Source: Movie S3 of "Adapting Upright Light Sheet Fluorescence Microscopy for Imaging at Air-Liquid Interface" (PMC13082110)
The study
The authors build a device that holds a pocket of air inside the medium bath of an upright light sheet microscope, and test it on mouse salivary gland explants, human epidermal cultures and adult fly brains.

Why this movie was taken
It is the demonstration on skin-like tissue. Human N/TERT-2G keratinocytes were grown on a PTFE Transwell membrane with 5 days at an air-liquid interface, then inverted and imaged live from the basal side at 37°C, 5% CO2. Magenta is mScarlet-I3-Keratin14 (keratin filaments); green is ER-StayGold (endoplasmic reticulum). No treatment is given. Single panel: a deconvolved lattice light sheet volume rendered in 3D inside a box frame, display gamma 1.5. The printed scale bar is 10 µm (the caption says 20 µm). The printed clock runs from 0:00 to 29:34 over 94 frames; its units are not stated, but minutes:seconds is likely (about 19 s per frame).

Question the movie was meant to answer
Can cells in this culture be followed live in 3D with the device, and what, if anything, do they do over the recording?

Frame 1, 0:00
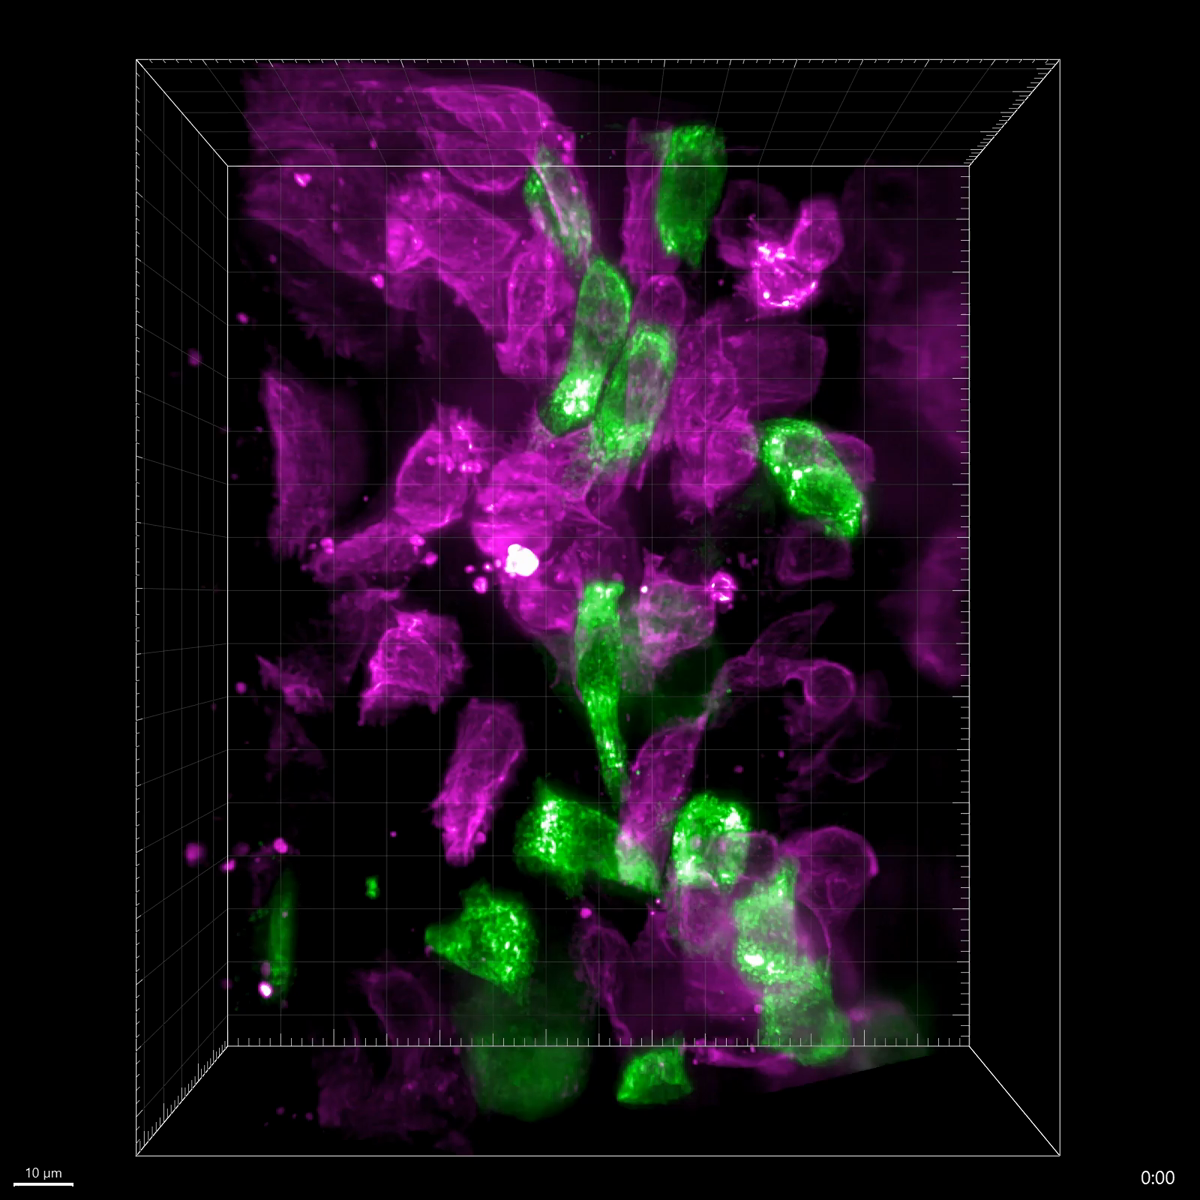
This culture models the epidermis, which renews itself from a basal layer of keratinocytes that divide, detach and move upward as they differentiate. Keratin 14 normally pairs with keratin 5 in these basal cells to form filaments, which anchor at desmosomes and hemidesmosomes and let the sheet bear strain. The endoplasmic reticulum makes membrane and secreted proteins, stores calcium and fills much of the cytoplasm, so its reporter also outlines the cell body. Air above and medium below promote stratification. The recording asks whether cells keep their places or crawl, change shape, divide or die while alive at that interface.

After five days at air, the labelled keratinocytes form a mosaic: most show mainly keratin 14 or mainly ER, so the reporters are probably expressed unevenly. The dark gaps may therefore hold unlabelled neighbours rather than empty space. Keratin runs as fine filaments through cell bodies and around their edges, while the ER is granular, with dense patches beside dimmer, probably nuclear, regions. Cells range from rounded to elongated, and one central ER-labelled cell tapers into a long tail, which suggests migration or squeezing between neighbours. Compact keratin-rich bodies may be aggregates or remnants of dying cells. One frame cannot show movement.

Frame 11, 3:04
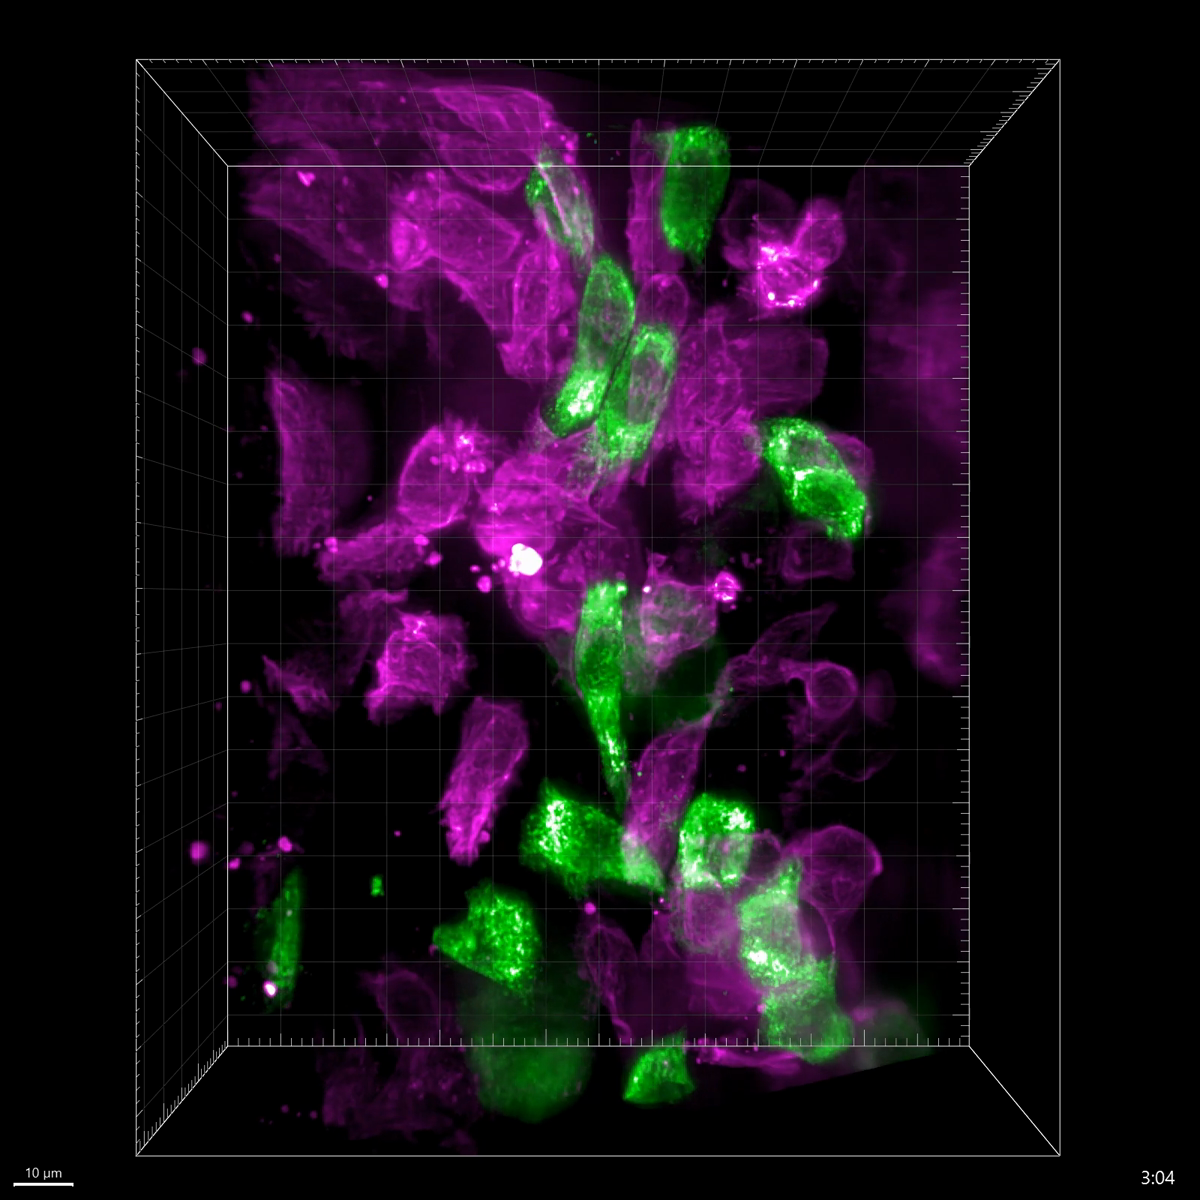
The keratinocytes hold their places and overall shapes over these three minutes, while their ER changes only in detail. The rounded ER-labelled cell beyond the tapered cell's tail keeps dense ER on two opposite sides of a dim central oval, probably its nucleus. In the tapered cell, ER brightens by about a tenth along the tail, but the tail neither retracts nor clearly advances, so its shape alone is not yet evidence of crawling. In other cells, ER sheets and tubules are remodelled within seconds to minutes by microtubule motors and cytoplasmic flow, which probably explains these small shifts.

The clearest change is in an ER-labelled keratinocyte at the edge of the field, whose labelled area grows by a quarter to a half. It may be spreading, but a cell sliding into the imaged volume would look the same.

Keratin 14 networks largely keep their layout, as expected of a load-bearing cytoskeleton that turns over more slowly than the ER. Most cells shift together by up to about a micrometre, which fits drift of the sample or membrane better than individual migration. No labelled cell visibly divides or breaks apart. The gradual changes fit a minutes:seconds clock.

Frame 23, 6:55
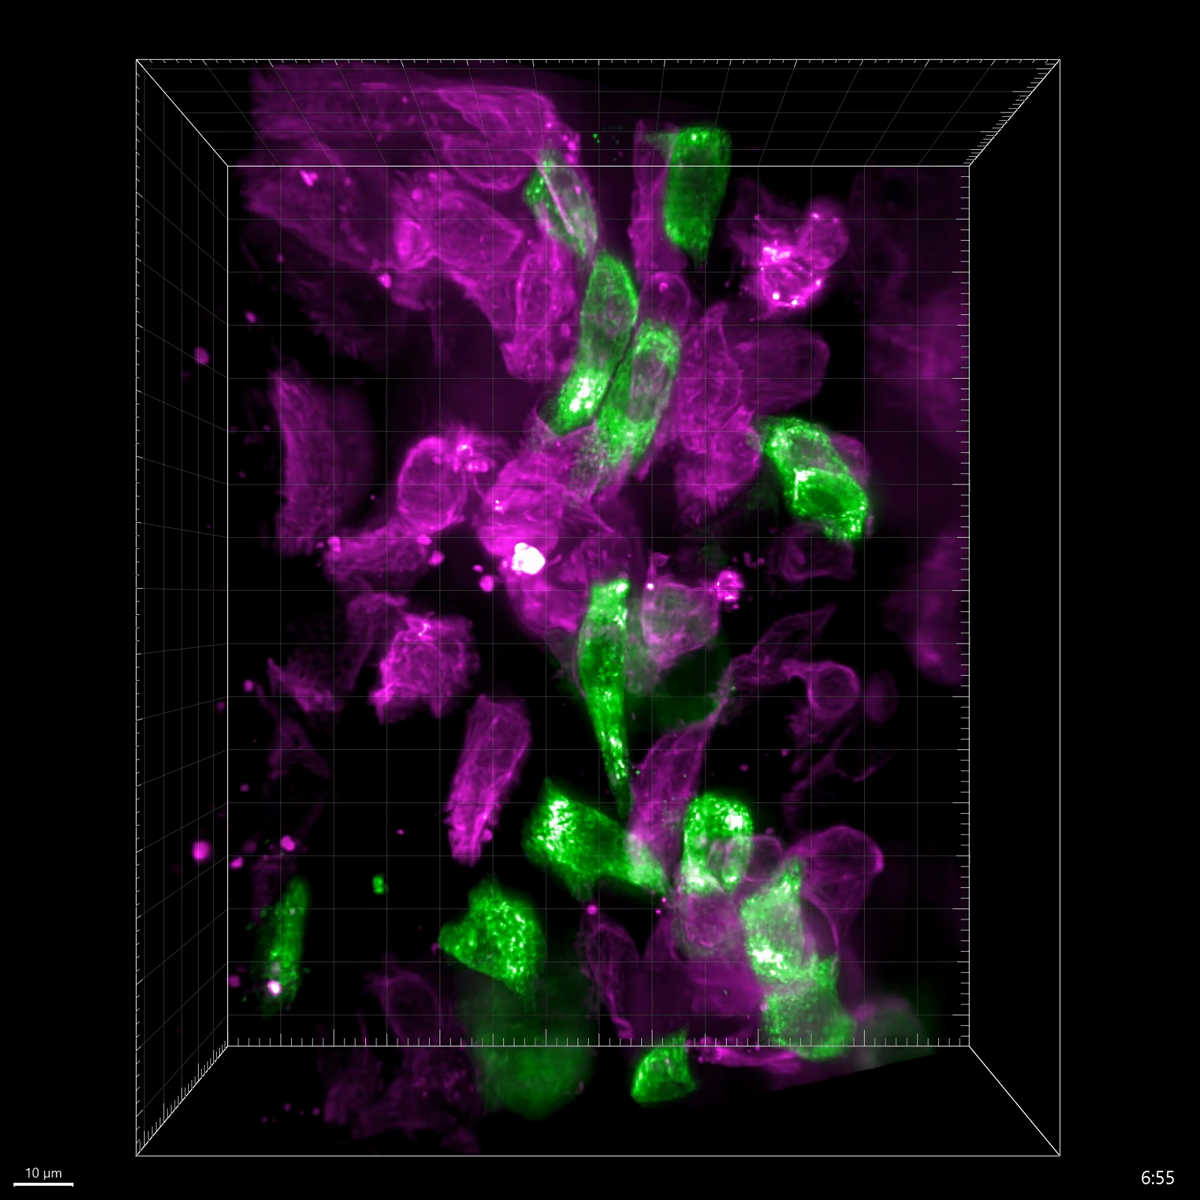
The keratinocytes stay settled, with slow change inside the cells and the first small retractions at a few free ends. In the rounded cell beyond the tapered cell's tail, dense ER still lies on two opposite sides and now frames a clearer central oval, probably the nucleus. In the ER-labelled pair or folded cell at the tissue's flank, bright ER outlines a dark oval more sharply, again probably a nucleus. Motor-driven ER remodelling would fit, although slight rotation or focus change could contribute.

The tapered cell begins to gather its brightest ER toward one corner of its blunt end, by roughly 1 µm. Its tail tip neither advances nor retracts. After nearly seven minutes, this makes fast crawling unlikely and favours a cell wedged or anchored between neighbours.

Three free ends draw in by about 0.5–1 µm: the far end of the edge keratinocyte, the arm that the neighbouring ER-labelled cell points toward it, and the outer end of an elongated keratin 14-labelled cell across the field. Local contraction or weakening adhesion could cause this. Other keratin 14 networks keep their layout, and cells again shift together by under a micrometre. No division or clear death is visible.

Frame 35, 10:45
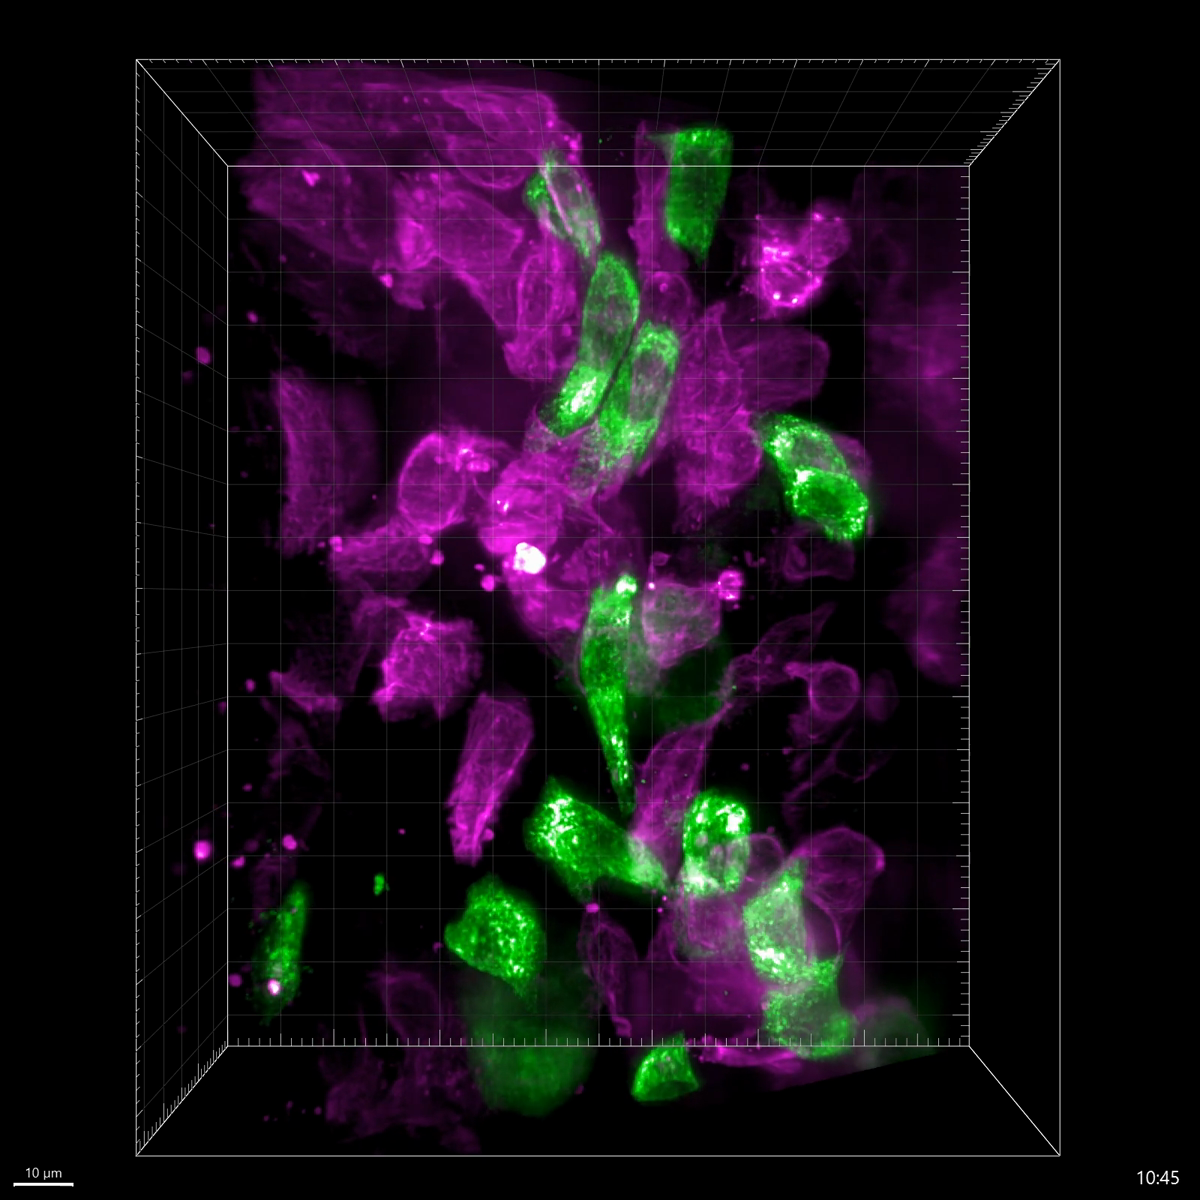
The tapered keratinocyte is now remodelling its blunt end, opposite the tail. ER that spanned a broad, flat edge gathers over about three minutes into a compact knob roughly 3 µm across at one corner, while the other corner slopes back by about 1 µm. Actomyosin contraction may be narrowing this end and pushing ER-filled cytoplasm into a small protrusion. A classic bleb usually swells within tens of seconds, so this slower change fits gradual reshaping better, though ER clustering alone could explain part of it. The tail tip has not moved, but a gap of 1–2 µm now separates the tail's flank from its elongated keratin 14-labelled neighbour: the cell looks held at its ends rather than simply wedged.

In the rounded cell beyond the tail, ER still surrounds one dim oval. The small spots that seem to divide it carry keratin 14 signal without any loss of ER, so they are probably keratin structures of this cell or an overlapping neighbour, not vacuoles.

The free ends of the edge keratinocyte, its ER-labelled neighbour and the elongated keratin-labelled cell each draw in by roughly another 0.7–0.9 µm. Most keratin 14 networks keep their layout, with no visible division or clear death.

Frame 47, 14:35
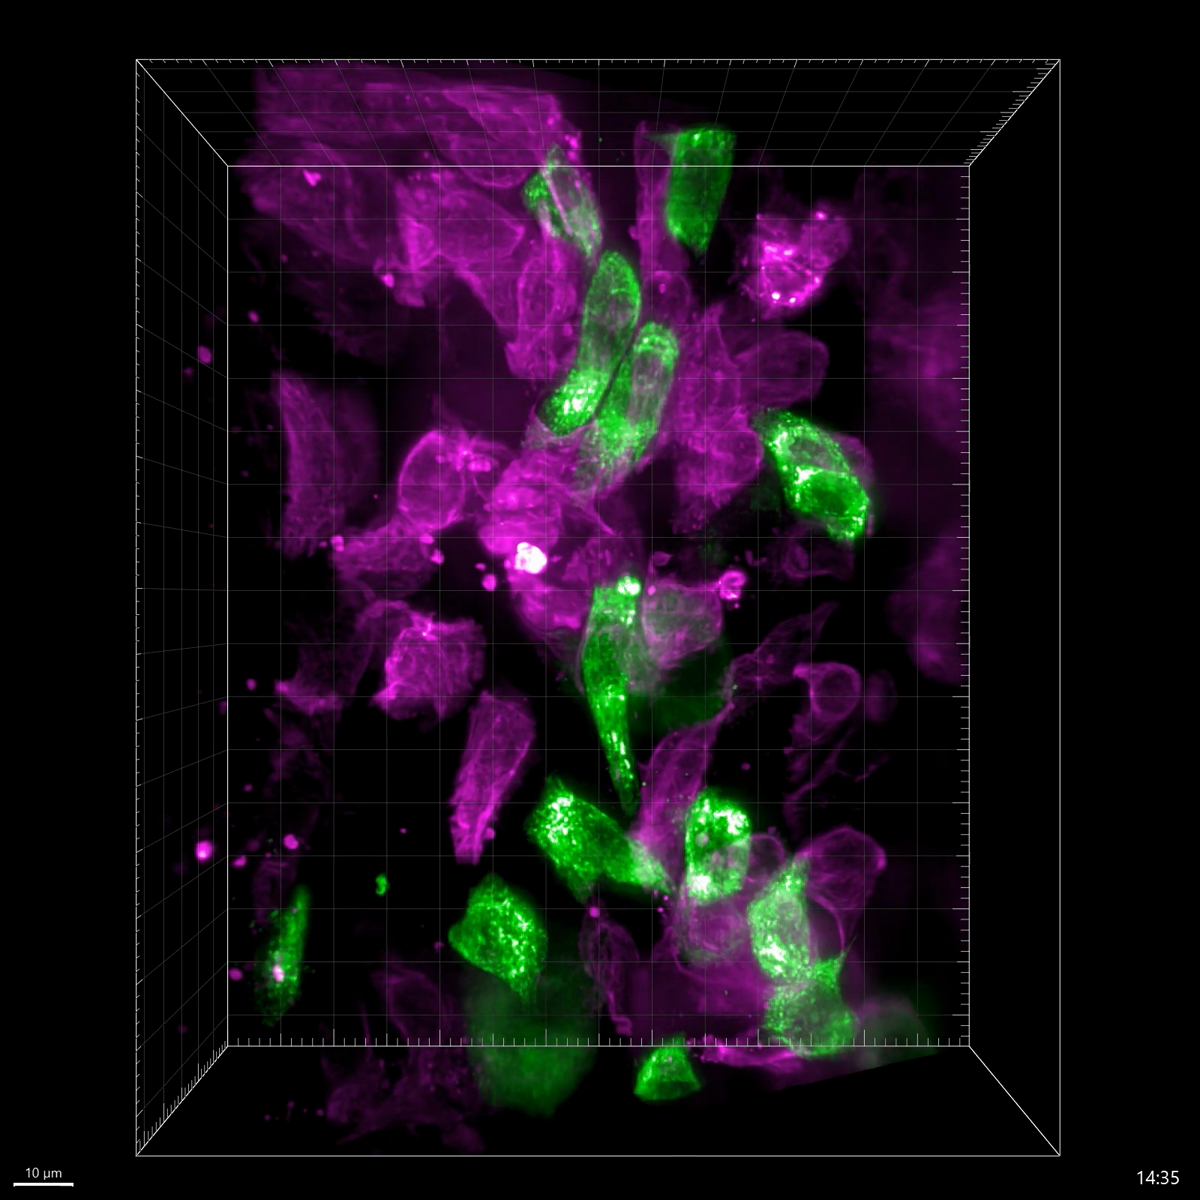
One ER-labelled keratinocyte at the edge of the field shifts a bright keratin 14-rich body about 2 µm toward its middle over nearly four minutes, while a small particle near its other end stays still. A particle just outside the cell moves about 1 µm the same way, so part of the shift is probably local drift or reshaping, leaving 0.3–0.6 µm per minute. Keratin flows inward at about 0.12 µm per minute in sessile keratinocytes and up to 0.9 in migrating ones (PMC7067805), so transport with actin is possible but would be brisk for a stationary cell. An engulfed fragment would look similar, and overlap in this projection cannot prove the body is inside.

The tapered cell keeps its compact ER knob, but its sloping corner partly fills back in, so the earlier change looks more like local ER and edge remodelling than sustained contraction. Its tail ER gathers into short streaks along the axis, perhaps guided by microtubules. The gap beside the tail now reaches its tip, which stays put.

In the rounded cell, ER condenses at the pole away from the tail and thins over the flank facing the tapered cell. The elongated keratin-labelled cell keeps shortening; most other keratin 14 networks hold their layout, with no visible division or clear death.

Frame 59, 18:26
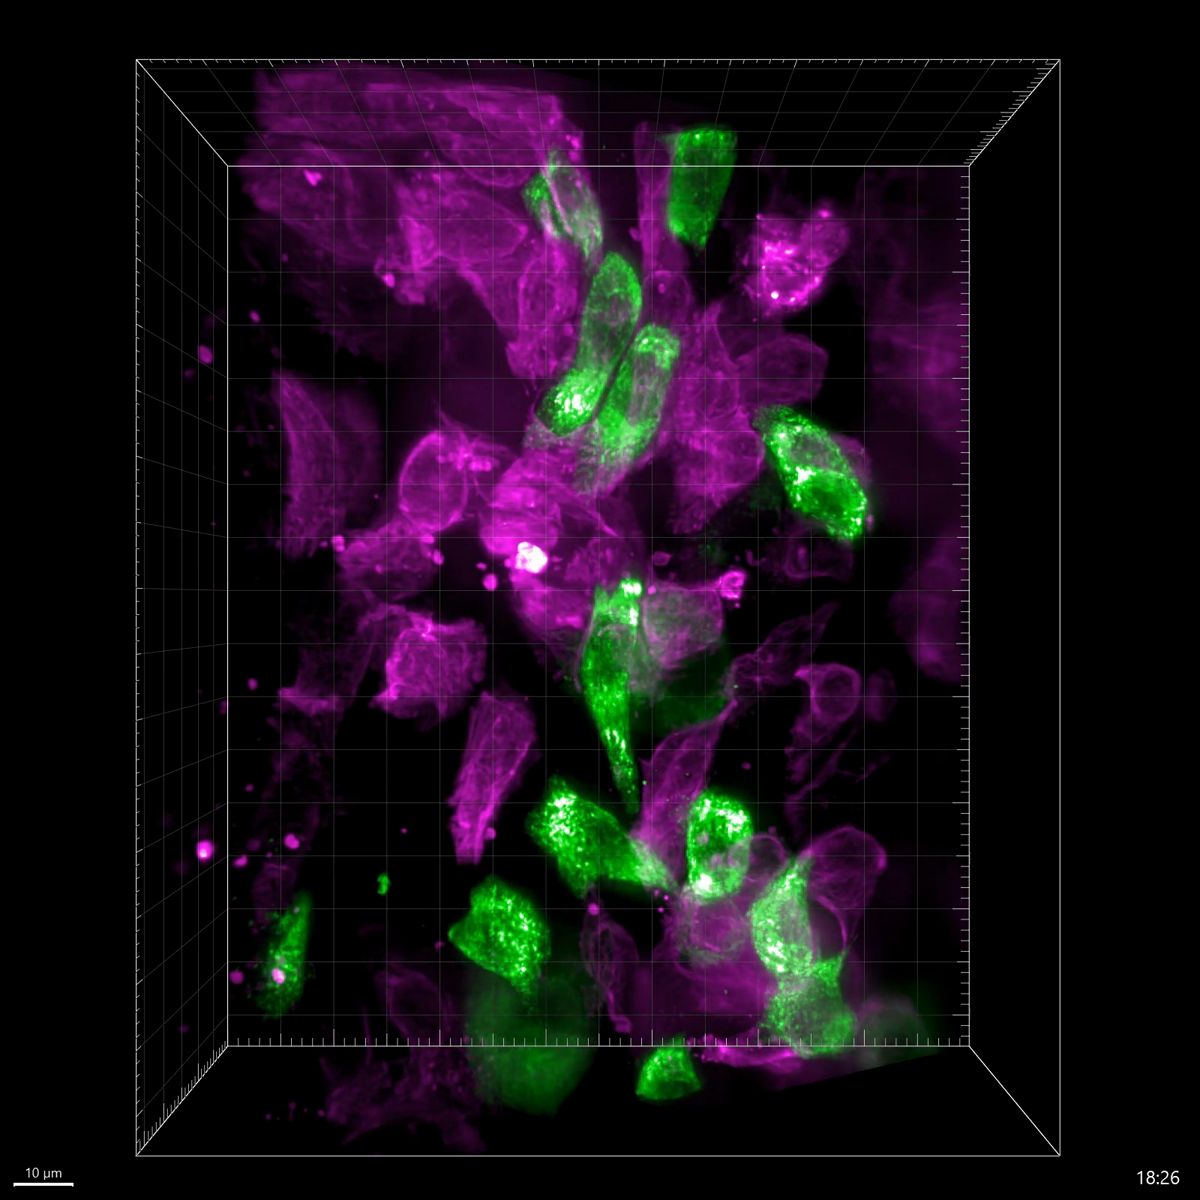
The system's activity is now ER movement inside cells plus slow withdrawal of free ends. The edge keratinocyte's keratin-rich body has stopped travelling inward: over nearly four minutes it moves little more than the neighbouring particle, as expected from shared drift. The earlier shift therefore looks like a brief episode rather than sustained transport, and may partly reflect reshaping of the cell. That cell's far end keeps drawing in, by another 1–2 µm, bringing its withdrawal to nearly 4 µm since about five minutes. Local contraction would fit, though rotation or fading of thin ER could mimic this. The uppermost ER-labelled cell also loses nearly 1 µm from its inner end.

The tapered cell keeps its ER knob, while dense ER collects just behind it and the opposite corner becomes narrower. Tail ER brightens in clusters farther from the tip and dims near it, probably by redistribution along the axis, yet the tip stays put. This supports a held cell whose ER moves independently of its body.

In the rounded cell, ER keeps rearranging around its single dim oval. Most keratin 14 networks hold their layout, and no labelled cell visibly divides or dies.

